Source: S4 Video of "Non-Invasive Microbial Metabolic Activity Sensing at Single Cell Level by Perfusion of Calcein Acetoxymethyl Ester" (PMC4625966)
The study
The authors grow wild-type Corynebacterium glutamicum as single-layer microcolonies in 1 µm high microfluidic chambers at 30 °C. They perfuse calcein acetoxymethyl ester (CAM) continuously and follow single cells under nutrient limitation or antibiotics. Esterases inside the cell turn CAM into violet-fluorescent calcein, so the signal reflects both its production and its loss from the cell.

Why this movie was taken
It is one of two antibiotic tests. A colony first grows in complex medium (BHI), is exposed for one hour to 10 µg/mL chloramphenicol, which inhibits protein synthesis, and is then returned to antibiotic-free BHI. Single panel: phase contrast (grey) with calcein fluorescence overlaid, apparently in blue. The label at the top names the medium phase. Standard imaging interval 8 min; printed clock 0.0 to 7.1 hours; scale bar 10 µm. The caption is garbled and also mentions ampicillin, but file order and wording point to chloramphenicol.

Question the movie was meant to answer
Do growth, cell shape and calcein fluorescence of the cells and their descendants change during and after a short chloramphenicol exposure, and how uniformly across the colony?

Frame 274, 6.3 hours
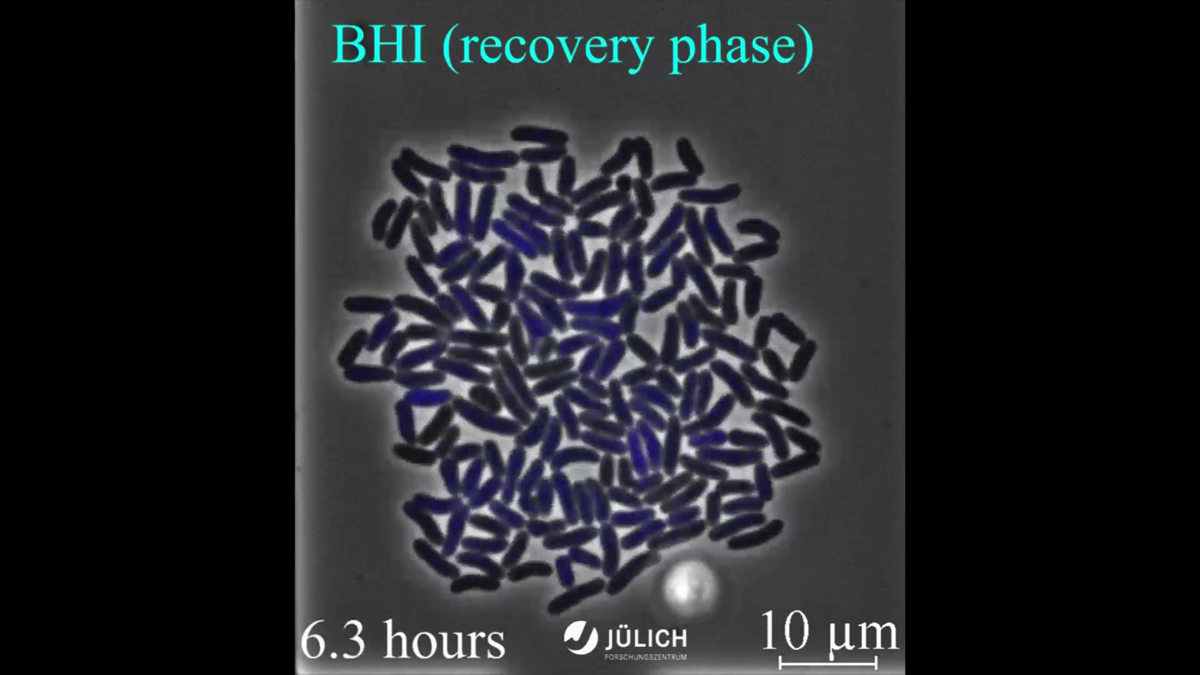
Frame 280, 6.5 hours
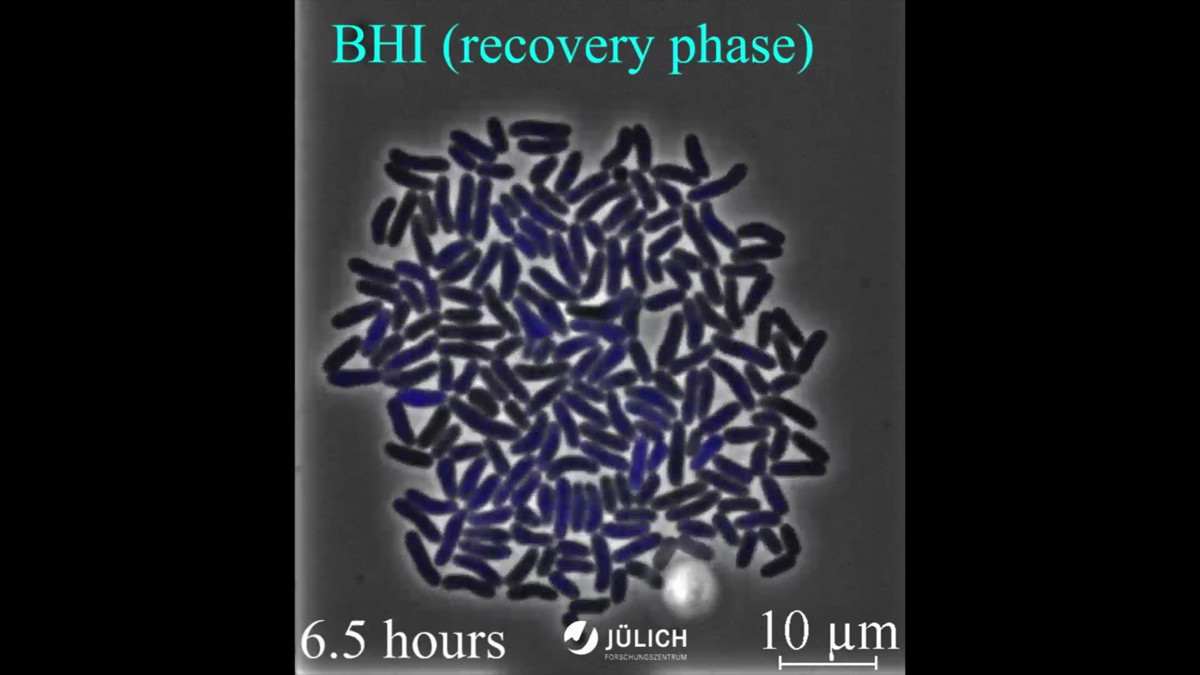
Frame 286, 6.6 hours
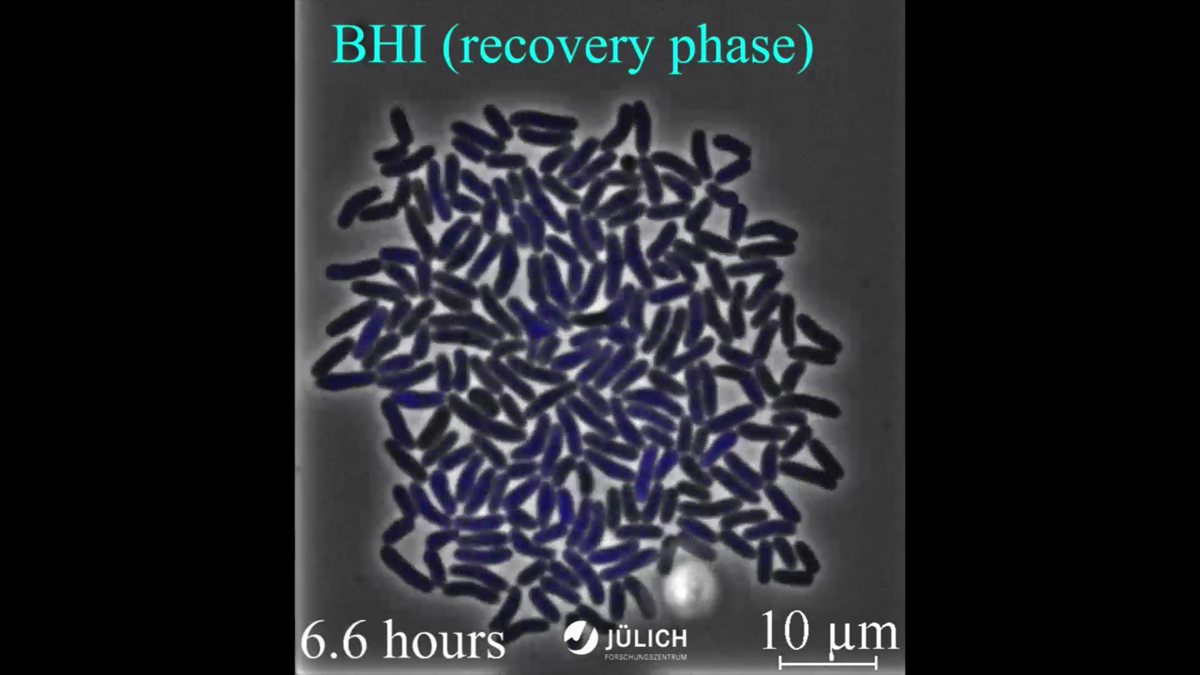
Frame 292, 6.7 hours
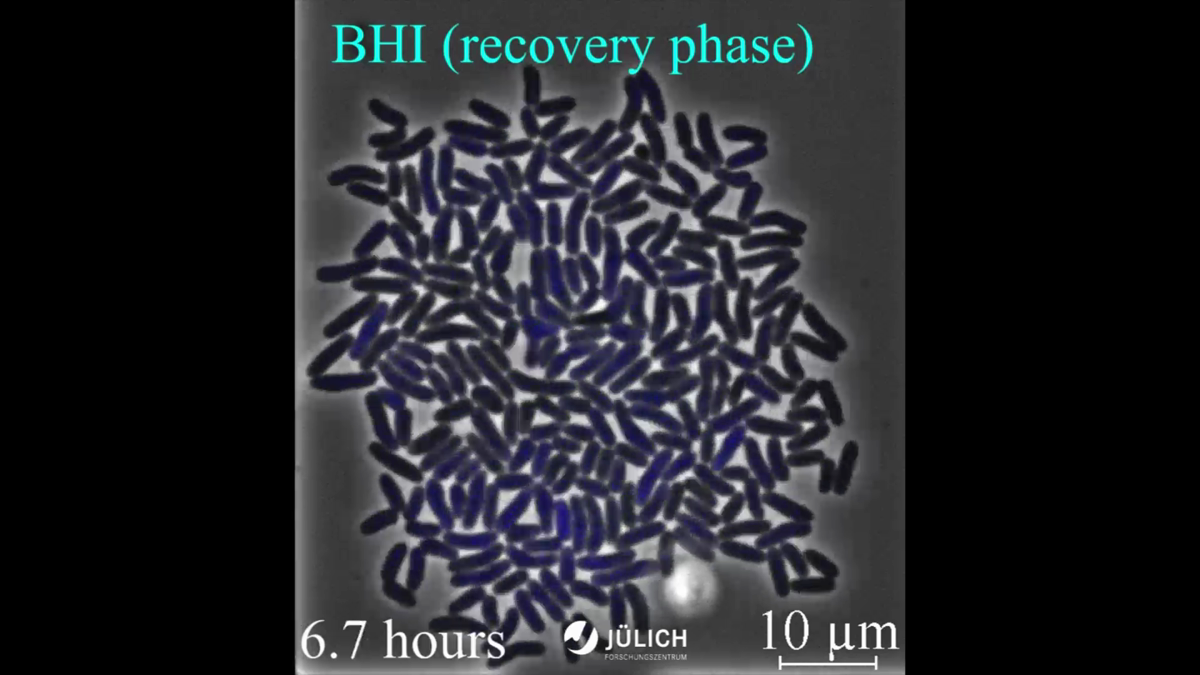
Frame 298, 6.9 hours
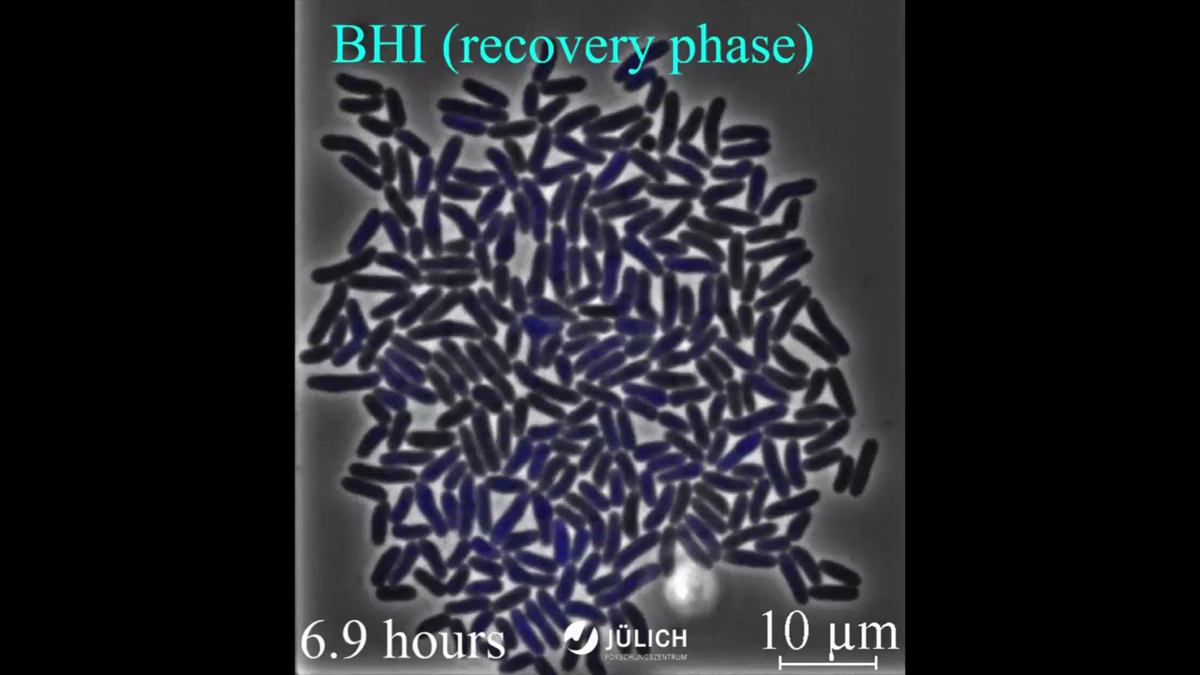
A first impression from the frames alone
One half of an attached sister pair abruptly loses its calcein and narrows while the other half keeps dye. In the frames, a rod that held calcein along its length has one half, about 3.5 µm long, near background one 8 min interval later. That half looks darker and tapered, and a gap opens beside it. The partner keeps about half of the earlier signal. The dark half does not lengthen or regain dye to the end, while neighbours keep growing. Dilution cannot act this fast. A sharp boundary implies a closed septum (inference). Narrowing with dye loss but no loss of phase density suggests permeabilisation and lost turgor without lysis, possibly from a faulty septum or envelope failure at division. It occurs over four hours after washout, so a link to chloramphenicol is unproven.

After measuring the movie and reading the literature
One half of a dividing bacterium suddenly empties
In one joined pair of bacteria, four hours after a brief antibiotic exposure and with the colony growing again, one half lost most of its dye within one 8-minute step and did not lengthen afterwards, while its partner kept about half; the same laboratory has already described half-dead pairs.

What can be claimed rests on one pair in one movie. A joined pair of Corynebacterium glutamicum near the colony centre held more calcein than nearly all its neighbours. In one 8-minute step, more than four hours after chloramphenicol was removed, its left half fell from 64.5 to 7.1 display units. The right half fell from 60 to 32 and then read 26-41. The pair kept place and outline and the colony median barely moved, so neither a swap of cells nor a display change fits. The emptied half did not regain dye or lengthen in the remaining 40 minutes or so.

The tests that would settle its fate, propidium iodide, a septum or membrane stain, and longer follow-up, cannot be run here. One test could be run and went against the first reader: width was 1.24 µm before and 1.21 µm after, and the later decline lies within scatter, with the partner drifting as well. Abrupt narrowing and lost turgor are therefore not supported. The blacker look is mostly missing blue, since the green channel hardly changes.

Sudden permeabilisation, probably death, of one compartment remains the best explanation. One measured ampicillin-treated cell in S3 fell from 24.2 to 2.5 and stayed dark. In S8, iron-limited cells turn dark while keeping an outline, and the paper calls these lysed but apparently intact (Fig 8). None of 18 inspected hits in untreated BHI panels showed it, but those panels are shorter and the search is weak in crowded fields. Evidence on the other side: another S3 cell dims abruptly and appears to regain dye, and here the partner dimmed in the same step. A living half that expelled its dye is thus unlikely but not excluded.

The cause is untested. The pair bends at its junction around the same time, and this species separates by fast mechanical fracture, which makes division damage plausible; the order cannot be resolved. A prophage trigger or a late drug effect is equally open, and one event gives no rate.

The kind is already in print. Fig 10B, which shows this experiment, ends near 5.2 hours and so omits the event. The same laboratory later described segmented cells with one dead and one intact pole under 50 µg/mL chloramphenicol (PMC5007472). Only the setting, a recovered colony after a short pulse, is left as new.

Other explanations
Burst of efflux or lost esterase activity in a living half: for, energy-dependent efflux in the paper, reversible dimming in S3, partner halved too; against, loss is near total, lasting and with no lengthening. About 12%; only longer follow-up or propidium iodide would exclude it.
Two unrelated cells swapping places: for, crowded field; against, outline and left tip stay put. About 3%.
Display or compression artefact: for, blocky chroma; against, six later images agree and the colony median is 20.1 before and 21.5 after. About 3%.
Other or unknown: about 2%.
Dilution by growth: excluded by speed and lack of elongation.
Triggers within the leading explanation, all untested: septation or V-snapping damage; CGP3 prophage or SOS induction (abstracts only); late chloramphenicol effect (for, half-dead segmented cells at 50 µg/mL; against, over four hours after washout of 10 µg/mL).

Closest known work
Nearest: PMC5007472 (Krämer 2016, same laboratory; text opened; its figures and videos not viewed). Same: species, violet calcein dye, chloramphenicol, and segmented cells with one dead permeabilised pole and one intact pole; lysed ghosts with rapid calcein loss; spontaneous death <0.01% without antibiotic. Differs: continuous 50 µg/mL there, four hours after a one-hour 10 µg/mL pulse here; no propidium iodide here. Left as new: only the setting, in 1 event.
PMC4625966 (opened): abrupt loss with intact outline in whole cells under iron limitation; not half a pair.
PMC4999543 (opened passages): fast mechanical daughter separation in C. glutamicum; no death in the passages read.
PMC6173762 (not opened, abstract only): CGP3 prophage induction in a subpopulation.

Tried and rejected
Cell swap, repeated frames, display artefact and dilution. First widths with fixed axes suggested a larger, inconsistent narrowing (1.44 to 1.28, with 1.21 at frame 270); re-centred axes removed it. Sudden-drop search: limited power, since true losses (22.0 in S3) score below false hits from moving cells (up to 73.6 in S2), and two S3 top hits were the text label. Literature searches found nothing nearer than PMC5007472.

